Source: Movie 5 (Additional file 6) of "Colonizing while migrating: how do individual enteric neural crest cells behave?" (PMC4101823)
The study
The authors use live confocal imaging of explanted embryonic mouse gut to follow individual enteric neural crest-derived cells (ENCCs), the cells that form most of the enteric nervous system, as they colonise the gut. Some ENCCs begin to become neurons and grow neurites during this time.

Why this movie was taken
It belongs to the part on neurites and migrating ENCCs. The explant is colon from an E12.5 Ednrb-hKikGR mouse, in which all ENCCs express KikGR, a protein that changes from green to red fluorescence after violet light. A group of ENCCs spanning the gut width, 600 µm from the migratory wavefront (most caudal cell), was photoconverted. Only the red channel is shown, so bright red marks photoconverted cells and their processes. Single panel, projected z-series, caudal to the right, X20 objective, one image every 5 min; the caption gives both 5 h and 9.5 h as the duration. No scale bar or clock; no drug treatment is mentioned.

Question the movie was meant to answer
Where do the photoconverted cells and their processes go over time, relative to the long axis of the gut?

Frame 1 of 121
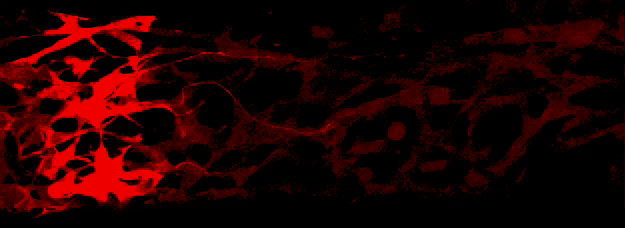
Enteric neural crest-derived cells (ENCCs) are colonising this E12.5 colon from its oral end, as a network of cells in contact with one another. From other work, gut mesenchyme supplies GDNF, which acts through Ret to promote their survival, proliferation and migration, while endothelin-3 acts through Ednrb to help keep them undifferentiated long enough to reach the anal end. A minority become neurons early and extend neurites while the population is still advancing. Photoconverted KikGR marks one cohort behind the wavefront, so the movie can test whether its cells and processes advance caudally, turn back or spread across the gut.

The cohort now forms a band across the gut, its cell bodies joined by short processes into strands around ENCC-free spaces, presumably filled by unlabelled mesenchyme. The much dimmer signal caudally shows that the network already continues well ahead, probably through weak signal from unconverted KikGR, so the cohort will be moving through occupied territory. At least two thin, bright processes already run caudally far beyond the band, one fairly straight and one curving before joining a dim strand. They are probably neurites grown before photoconversion and filled by converted protein diffusing from their cell bodies. One frame cannot show whether they are growing.

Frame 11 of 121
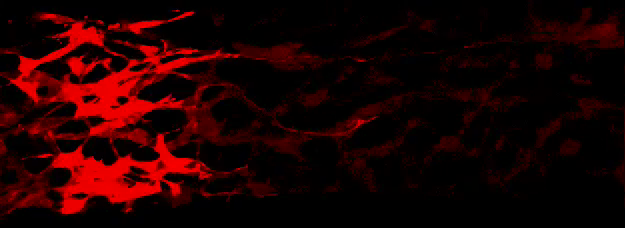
The photoconverted ENCCs are loosening from a compact band and spreading along the network, mostly caudally. Over about 50 minutes, cells at the caudal edge become elongated along the gut and push out tapered leading processes, while a few labelled cells also reach orally, so movement is biased rather than uniform. Within the band, contacts break and reform as gaps open and close, probably because cells pull on and crawl over one another.

The curved process is growing: its tip advances caudally along a dim strand, then draws back slightly and broadens. That stop-start behaviour suits a growth cone exploring its substrate, and supports the neurite reading. The straighter process can be traced farther caudally, as broken bright segments, though growth and filling with converted protein are hard to separate there. Labelled cells extend along its initial course, consistent with cells following neurites or sharing their path. The dim network's fading probably reflects bleaching, not cell loss.

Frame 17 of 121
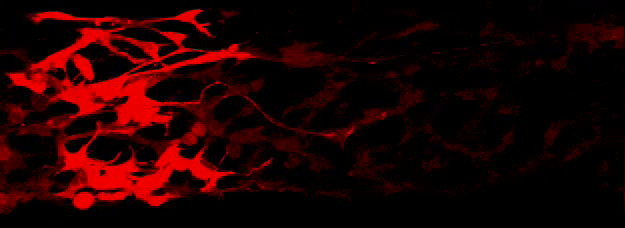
ENCCs are dividing while the network rearranges. At the caudal edge, a moderately labelled cell that had spread along a strand rounds up over about 10 minutes, then is replaced by two small, round, touching bodies, almost certainly a mitosis. Another labelled cell has rounded at the gut margin but has not split; it may be entering mitosis or dying. In other work, ENCCs proliferate as they migrate, which supplies cells for the lengthening gut.

The curved neurite is exploring rather than advancing. Its tip forks where the dim strands meet, sending one branch caudally and one across the gut; both then shorten, leaving a broad growth cone near the junction. Probably the branches sample alternative ENCC paths before one is stabilised. Its shaft is now clearer and appears to lead back to the central labelled cluster, supporting an origin within the cohort.

Around it, cells keep exchanging contacts and gaps widen in the band. Its caudal front meanwhile keeps advancing as edge cells stretch along the gut, by about a sixth of the gut width in 30 minutes, which is more than the small caudal shift of the surrounding tissue.

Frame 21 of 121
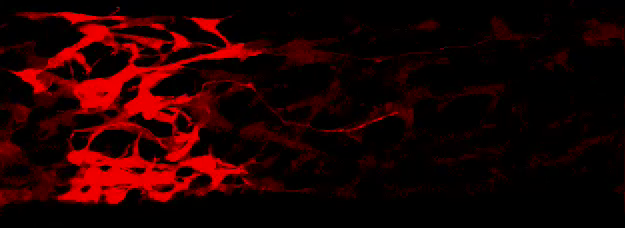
The curved neurite has resolved its choice at the junction: its caudal branch is now the main process, while the transverse one has shrunk to a stub. Over about 10 to 15 minutes the caudal branch lengthens along a dim ENCC strand, then gains little more, and the whole distal course becomes continuous and bright. Probably microtubules entered and stabilised one branch while the other lost actin support. Its shaft also shifts near the cohort, perhaps tugged by moving cells.

The straighter neurite can now be followed farther caudally, though better filling or focus could explain this as well as growth.

ENCCs are still exchanging contacts. Two central cell masses separate, opening a gap that a fine process then begins to cross, while slender processes link the central cells to those near the margin. The rounded marginal cell loses its round shape within 5 minutes without visible fragments, which favours division or respreading over death. The cohort's caudal edge has advanced little.

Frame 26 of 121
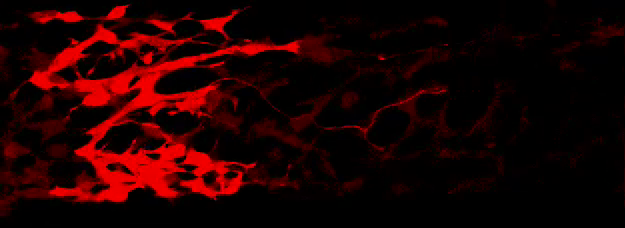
The curved neurite now supports two branches. The transverse stub regrows over the first 10 to 15 minutes, while the caudal branch reaches the next strand junction, briefly bends and forks there, and gains little. The caudal branch then lengthens markedly in the last 5 to 10 minutes along another dim ENCC strand. The two branches pass on either side of an ENCC-free space, suggesting that each uses ENCCs, or the matrix around them, as substrate. The earlier note that the choice was resolved was therefore premature: the stub probably kept enough cytoskeleton to restart.

An elongated ENCC at the cohort's front advances steadily toward a dim ENCC ahead, so caudal movement has resumed along this path, which the straight neurite shares. Elsewhere cells change partners: one central cell loses its processes to the central mass, becomes compact within 5 to 10 minutes, and moves into the marginal cluster. This movement across the gut enlarges the gap behind it, although a thin strand still spans the space.

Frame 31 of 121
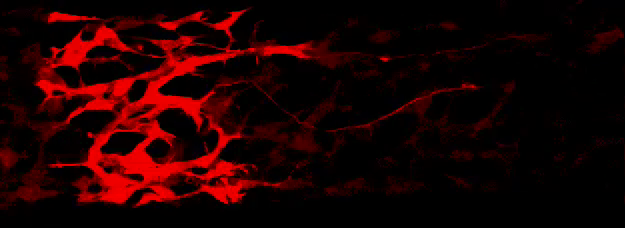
The curved neurite has given up its transverse branch and put its growth into the caudal one. The transverse branch fades within 5 to 10 minutes, leaving an isolated bright spot and then a short spur, so it probably thinned and withdrew. The caudal tip advances over about 20 minutes, then pauses as its growth cone broadens. Meanwhile the kinks in the shaft straighten, consistent with tension from the growth cone once the side branch no longer anchored the shaft, though gut or ENCC movement could contribute.

ENCCs in the cohort are rebuilding links more than advancing. A cell of the marginal cluster sends a process across the widened gap, reaching the central strand within about 15 minutes; the link then thickens into an arc, while other cells ring a smaller ENCC-free space. A new process also points orally, and the elongated front cell makes little net progress. The straight neurite is traceable farther caudally, but growth and filling remain inseparable.

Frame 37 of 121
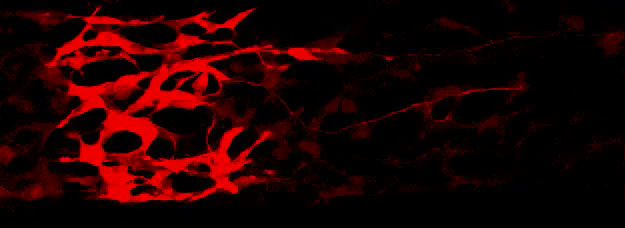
The curved neurite keeps extending caudally in bursts: its tip hardly moves at first, jumps to the next dim ENCC junction within about 5 minutes, then creeps just past it. Near the middle of its distal course, a faint process leaves the shaft within about 10 minutes and curves around a small ENCC-free space. It may be a new collateral, or a dim ENCC pressing against the shaft.

ENCC links are proving short-lived. The thick arc joining the marginal cluster to the central strand breaks within about 10 minutes, and its cell draws back into the cluster. Fine processes from both sides then explore the gap, and a thin thread spans it by the end, so contact is lost and remade without cell bodies crossing. The cluster meanwhile sends two stout processes caudally. Above the central mass, a small fan-shaped cell or process now divides another gap.

The front cell first shortens into a compact body, then extends a slender caudal leading process along the straight neurite's path while its body barely advances. Probably protrusion and body movement alternate.

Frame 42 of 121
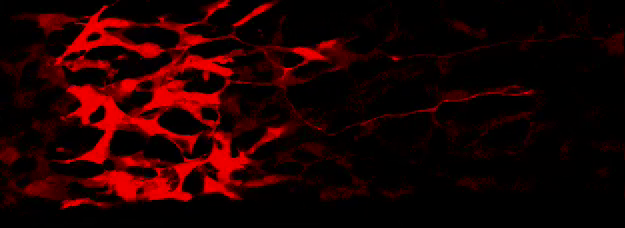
ENCCs in the central mass are bridging gaps while older links give way. One cell pushes a broad process caudally into the large gap over about 10 to 15 minutes, its tip tapers, and it joins the far strand within another 5 to 10, dividing the space. Meanwhile the bridge beside it thins steadily and finally breaks, merging two ENCC-free spaces, probably because cytoplasm shifted into the new process.

At the caudal edge, the strand behind the front cell shrinks to a fine thread, yet its body barely advances and its leading process shortens. The marginal cluster withdraws one of its two stout processes, and an elongated cell near the opposite margin separates from its strand. Losing neighbours therefore does not by itself produce rapid caudal migration.

The curved neurite's tip gains only slightly. Its faint side process shortens and regrows across the gut from a bright spot on the shaft, favouring an exploratory collateral over a dim ENCC. The straight neurite is now nearly continuous, but fluctuating visibility makes growth uncertain.

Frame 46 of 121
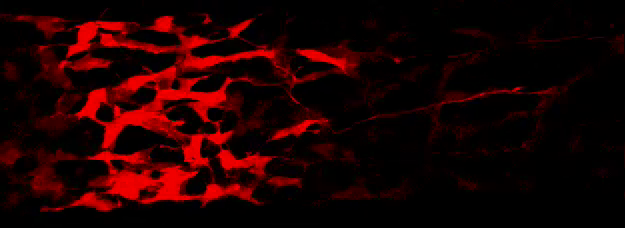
An ENCC is leaving the marginal cluster and moving caudally toward the curved neurite. What I earlier called a stout process of the cluster looks more like this cell: it loses its remaining broad link over about 10 minutes, then lengthens quickly in the last 5 to 10, until its leading tip lies near the neurite's bend. It may be using the shaft as a guide, or both may share a matrix path.

The front cell is steering: it briefly carries two leading processes, then keeps the one angled toward the gut's centre. Behind it, another ENCC stretches caudally along the same strand, while the detached cell near that margin shortens and rejoins the network.

In the central mass, a bridge toward the marginal cluster thickens as cell material moves into it. A fine thread crosses the merged gap but does not last.

The curved neurite advances modestly, mostly late, reaching another dim ENCC strand. Its supposed collateral now blends into a broad dim strand, which weakens that reading.

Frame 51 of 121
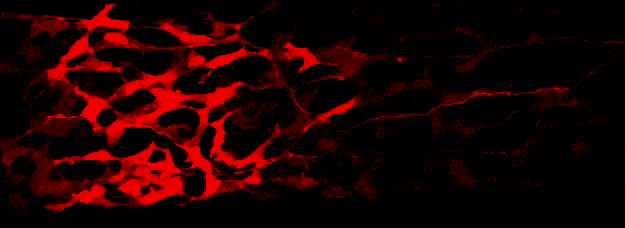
Central ENCCs are rebuilding their links across the gut, even as one cell advances caudally. Over about 20 minutes, a bridging cell lengthens into a thick strand reaching the marginal cluster, while several small ENCC-free spaces beside it merge into one slit bordered by a second transverse strand. The marginal cluster opens into a mesh. Probably the cells redistribute cytoplasm into contacts that hold and withdraw it from others.

The detached cell moves like an inchworm: it pulls in its rear, stays compact for about 10 minutes, then stretches caudally. It crosses the curved neurite but angles away from the neurite's distal course, so the shaft is not its only guide. Behind it, another ENCC extends a process toward its former position. The front cell instead shortens and backs up orally.

Within the last 5 to 10 minutes, a slender process becomes visible running orally from the central mass, so the cohort's processes do not all point caudally. The curved neurite gains only a little ground.

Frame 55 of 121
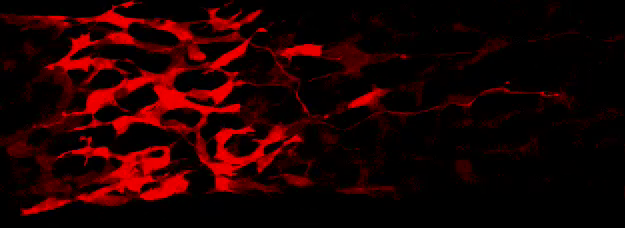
The detached ENCC has become fully solitary and keeps moving caudally. It pulls in its trailing process within about 5 minutes, then its whole body creeps forward behind a short leading tip. Its tip now lies close beside the curved neurite, so my earlier inference from its diverging path looks weak. With the cell gone, the shaft behind it can be followed unbroken. The neurite's tip gains nothing and remains an irregular growth cone.

Isolation is not enough for progress: the front cell sends a process toward the gut margin for about 10 minutes, withdraws it, and stays put.

The cohort is again trading one link for another. The recently thickened bridge to the marginal cluster drains to a thread, while a neighbouring strand lengthens and takes its place. Farther caudally, cells close a ring and push processes forward. A marginal cell meanwhile stretches orally along the gut edge, mostly in the first 10 to 15 minutes, so spreading remains biased rather than one-way.

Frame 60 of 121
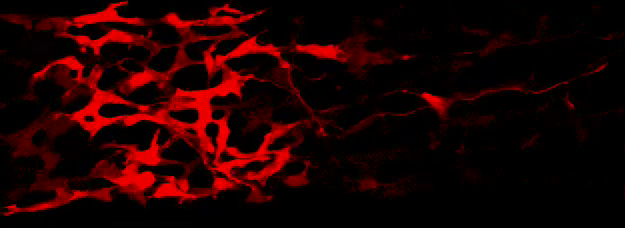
The solitary ENCC has met the curved neurite. Over the first 10 minutes it stretches caudally beside the shaft; its front then bends toward the shaft, and the body shortens onto it over the next 10 to 15 minutes, leaving a thin trailing process. This revives neurite guidance as a possibility, but a faint process extending across the gut from the cell means it may yet leave the shaft.

The neurite escapes its pause by branching. A faint new branch becomes distinct within about 15 minutes, then lengthens and fills caudally along a dim ENCC strand, while the old tip persists as a short spur. Probably microtubules have invaded the new branch.

The front cell moves caudally again, and an ENCC behind stretches along the same strand until they nearly touch. In the cohort, a transverse process at the oral edge links two cell groups for only about 5 to 10 minutes, while central cells build a thicker transverse strand. The marginal cell keeps extending orally.

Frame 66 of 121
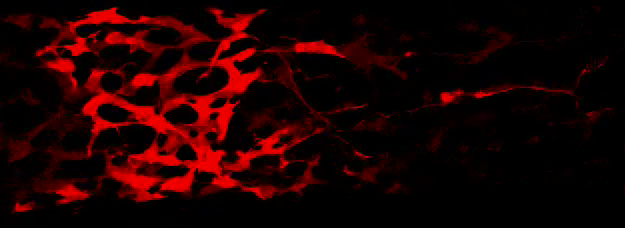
The solitary ENCC redistributes along the curved neurite and may have divided there. It becomes compact over about 10 minutes; within another 10 a second bright body appears farther caudally on the shaft, nearly two cell diameters away and joined to the first by dimmer material. The second body then flattens along the shaft while the first begins to regain its bulk. Mitosis is possible, but no touching pair of round daughters is resolved, so one stretched cell shifting its contents along the neurite explains this equally well. Either way the cell stays on the shaft, favouring guidance over the departure I considered earlier.

The neurite's own choice is reversing again. Its newer branch gains no ground and dims, whereas the old spur is now clearly joined to the shaft and turns faintly caudally. The shaft straightens up to the fork, as if under tension. Nearer the cohort, two slender processes grow caudally and obliquely from where the shaft bends, perhaps collaterals or separate neurites that had followed it.

Central ENCCs gather into a multi-armed hub, while an elongated neighbour loses its contact with it in the last 5 to 10 minutes. The oral-going marginal process breaks into separate compact bodies, and the front cell hardly moves.

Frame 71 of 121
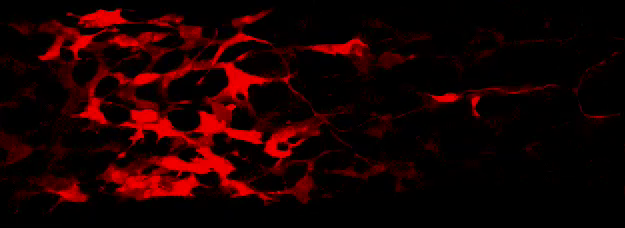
The two bright parts of the solitary ENCC, or its possible daughters, pull in different directions. The main body spreads along the curved neurite over about 10 to 15 minutes, but toward the oral end, then draws partly back. The second body fades into the shaft, and in the last 5 to 10 minutes brightens again at nearly the same place, bending off across the gut. That recurrence suits a lasting adhesion of one stretched cell, though a daughter temporarily flattened on the shaft would look similar. A neurite can therefore hold a cell without setting its direction, so I gave guidance too much weight earlier.

The neurite keeps both terminal branches, which curve around an ENCC-free space. The old spur's branch becomes continuous caudally, mostly in the last 5 to 10 minutes, supporting its recovery, while the shaft just behind the fork dims.

The front cell advances modestly, its bulk gathering at the leading end above a tapered rear, probably as the nucleus is carried forward. In the cohort, a caudal cell separates from the central hub and curls into a hook; the hub withdraws one arm, then extends another toward it, while a neighbouring mass reaches toward the neurite shaft.

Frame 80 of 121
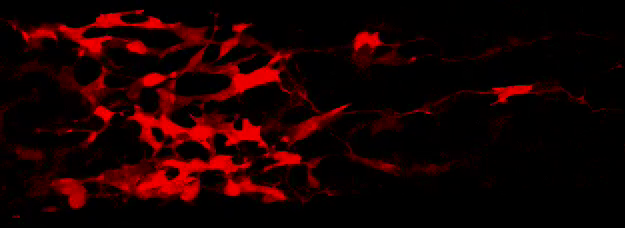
The ENCC on the curved neurite resumes caudal travel along the shaft. Within the first 10 to 15 minutes the two bodies become one long spindle, which then advances and shortens over the last 15 to 20. This merging makes parts of one cell the simpler reading, although daughters that overlap again would look alike. Either way, the return to caudal movement strengthens the case for the neurite as a track, though not for it setting direction.

The hooked ENCC straightens over about 30 minutes, separates from the hub and points a tapered tip toward the same shaft. The front cell instead pulls in its rear and stays compact without advancing. The straight neurite is now clear on both sides of it, and an oblique process brightens caudally along a dim strand, so at least three routes lead caudally.

In the central mass, an ENCC stays spherical for about 10 minutes, probably in mitosis, though no daughters are resolved. Strands beside it then break, merging gaps, while marginal cells still reach orally.

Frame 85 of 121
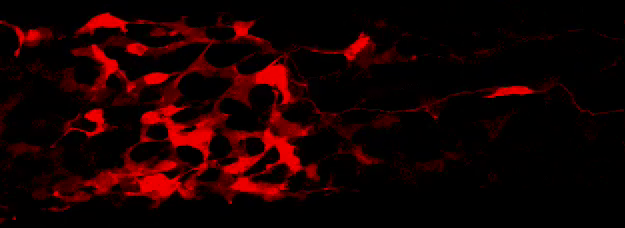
Central ENCCs are rebuilding a link across the gut at the cohort's caudal edge. A bright cell near the marginal cluster first broadens, then curves a process around an ENCC-free space over 10 to 15 minutes; a thin process rises from the central mass, and the two meet in the last 5 to 10 minutes, nearly closing a ring. The formerly hooked ENCC instead loses its pointed tip within 10 minutes, and its dim body seems to rejoin the central mass, so reaching toward the shaft did not commit it to that route.

The ENCC on the curved neurite advances for about 15 minutes, then slips back, with almost no net gain, so it shuttles along its track. Beyond it the neurite is clearer, running caudally out of view. The oblique process fades to fragments, making my third caudal route doubtful.

The front cell sends a process orally along the straight neurite's path and shifts slightly that way. Near the margin, an oral cell breaks its link with its neighbour.

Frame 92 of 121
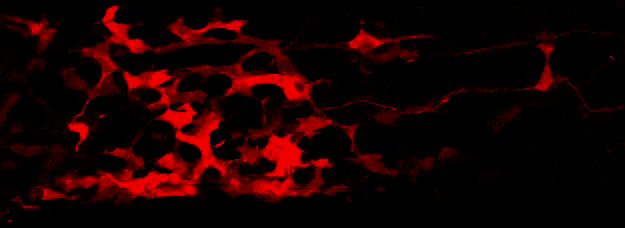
The ENCC on the curved neurite is reaching across the gut to the straight neurite. It slides caudally to the bend over about 20 minutes and shortens into a compact body with a side protrusion. In the last 5 to 10 minutes that protrusion lengthens rapidly and meets the straight neurite, where its end broadens, while the cell's bulk stays on the first shaft. Probably the bend gave a slender leading process room to explore, and adhesion to the second neurite now anchors it. Track-following is therefore not exclusive; whether the body will transfer is undecided.

The nearly closed ring in the cohort was transient: its link breaks within 10 minutes. A fine process from the central mass then spans the gap for about 15 minutes and withdraws, while the bright cell above stretches into a transverse arc. The central mass draws into two groups, merging ENCC-free spaces between them.

The front cell drops its oral process, becomes compact, then sends new ones, including one caudally, so its oral shift was brief.

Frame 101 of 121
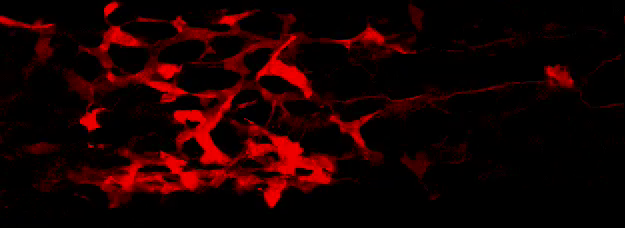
The ENCC on the curved neurite has abandoned its crossing. Its transverse process thins, then withdraws within about 15 minutes; the body next slides a short way caudally along the original shaft and spreads with an irregular edge. Contact with the straight neurite was thus probably too weakly adhesive to pull the cell across, so my earlier idea that it anchored there looks wrong. The shaft's kinks straighten, most clearly in the last 10 minutes, perhaps under pull from this cell.

A bright central ENCC rounds up within 5 minutes, becomes two-lobed within another 10, then spreads again. This suggests mitosis, although overlapping cells could look the same.

The cohort again builds across the gut: the hub sends a stout oblique process along a dim strand, mostly in the last 10 minutes, linking it to marginal cells, while the arched cell extends an arm toward the margin. The front cell regains an oral link without net advance, and its dim neighbour separates toward the margin.

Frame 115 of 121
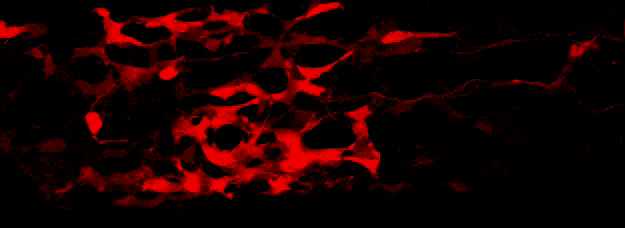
The ENCC on the curved neurite leaves the shaft along a leading process of its own. Over about 15 minutes it extends a slender process toward the gut margin, beside the neurite's oblique terminal branch but separate from it; the tip passes the straight neurite, then draws back and broadens near it. The body follows over the next 25 to 30 minutes and ends near the straight neurite's distal course, still joined to the shaft by a tapering tail. Its first crossing failed, but this second one carries the body, so the earlier withdrawal was only a delay. The shaft ripples, partly straightens, then ripples again while the cell leaves. The cell may have been pulling it taut, but a forked cohort ENCC touches the shaft orally and could move it too.

At the oral side of the cohort, a moderately labelled ENCC rounds up over about 20 minutes, becomes two touching bodies within another 5 to 10, and these then separate: almost certainly a mitosis.

At the cohort's caudal edge, the forked ENCC separates, and central cells push a stout process caudally that closes a ring with it. It then rounds up briefly and respreads; no daughters are resolved, so mitosis is uncertain. The stout oblique strand of the hub breaks up, and its cells reassemble around smaller spaces. The front cell stays put for about 45 minutes, then extends a long caudal process along the straight neurite's path.

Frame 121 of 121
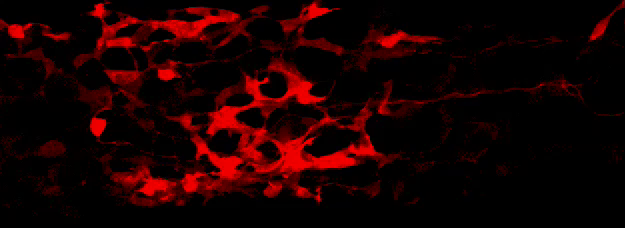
The front ENCC has almost certainly divided. It pulls in its long caudal process and becomes round within 10 minutes, shows two touching bodies 10 minutes later, then stretches out caudally again in the last 10. Its stalling may partly reflect preparation for mitosis.

The ENCC that had crossed from the curved neurite now lets go of it. Within 10 to 15 minutes its thin tail loses contact with the shaft; the cell becomes a spindle and travels obliquely past the straight neurite's path, caudally and toward the gut margin. No continuous process remains between it and the shaft, so that link was the cell's own trailing process. The shaft and its other caudal branch persist, so the neurite served only as a temporary track, and the straight neurite did not capture the cell either.

In the cohort, the arched cell shifts caudally and joins its neighbours in a ring, while threads in the hub give way to thicker walls. The mesh thus keeps rebuilding its links while the long neurites hold their mainly caudal course and the departing cell crosses between them.

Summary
ENCCs colonise the colon as a contact network, while cells that have begun neuronal differentiation probably send neurites through it. From other work, GDNF–Ret and endothelin-3–Ednrb signalling are both required for progenitors to reach the hindgut (PMC11623925), and many early neurons grow caudally projecting neurites in close association with migrating ENCCs (PMC4370736). By frame count at 5 min the movie lasts about 10 h; the caption gives less.

At 0 h the cohort spans the gut, with two long processes already extending caudally. By 2.5 h it has opened into a mesh spread mostly caudally, and the curved neurite has advanced in bursts, along dim ENCC strands. One ENCC becomes solitary by 4.5 h and contacts this neurite by about 5 h. Around 5.5 h it separates into two bright parts that later merge; division there is possible but not shown. It shuttles along the shaft, fails once to cross to the straight neurite, then crosses on its own leading process and leaves for the gut margin by 10 h. Clear mitoses occur at the cohort's caudal edge (about 1.3 h), at its oral side (about 9.3 h), and in the front cell, which mostly stalls and then divides in the last half hour. Links form and break throughout.

The labelled mesh ends about one gut width farther caudally. The dim network and a swelling on the straight neurite also shift caudally, by up to about a third of a gut width and mostly in the first half, so tissue stretching or drift may explain part of this but not all.

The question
The movie answers this partly. The long processes run mainly caudally, roughly parallel to the gut's long axis: two are present in frame 1, the curved one visibly grows through frames 31 and 55 by far more than the tissue shifts, and its caudal course remains in frames 80 and 121. Growth of the straight one cannot be separated from filling with converted protein or from tissue shift. Shorter processes also point orally or across the gut.

Cell bodies spread mostly caudally but less predictably. Some reach orally (frame 55), others reverse or cross the gut, and one travels along the curved neurite (frame 80) before leaving it (frame 121). A single explant, without a fixed landmark or resolved cell origins, cannot quantify this bias or prove guidance.

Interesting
1. An ENCC on a neurite can leave it by its own leading process. Its first protrusion reaches the straight neurite and withdraws (frames 91–96); a second, separate from the neurite's branch, carries the body across (frames 102–110). Neurites may be optional tracks. Fairly sure of the crossing, unsure what makes the second attempt succeed. Test: label neurites and cells in different colours, and cut the straight neurite before a crossing.

2. The curved shaft is nearly straight while an ENCC sits on it (frames 101–104) and ripples as the cell departs (frames 106–110). Migrating cells may pull neurites. Low confidence: the shaft was kinked with the same cell on it at frames 88–92, and a second ENCC touches it. Test: sever the shaft or ablate the cell with a laser and measure recoil, with mesenchyme labelled to subtract drift.

3. The curved neurite repeatedly pauses, forks and switches its favoured branch (frames 17–31 and 60–71), usually along dim strands. Branch competition on an ENCC substrate could set its route. Fairly sure of the switching, unsure of the cause. Test: image EB3 and actin in growth cones, and ablate ENCCs ahead of one branch.

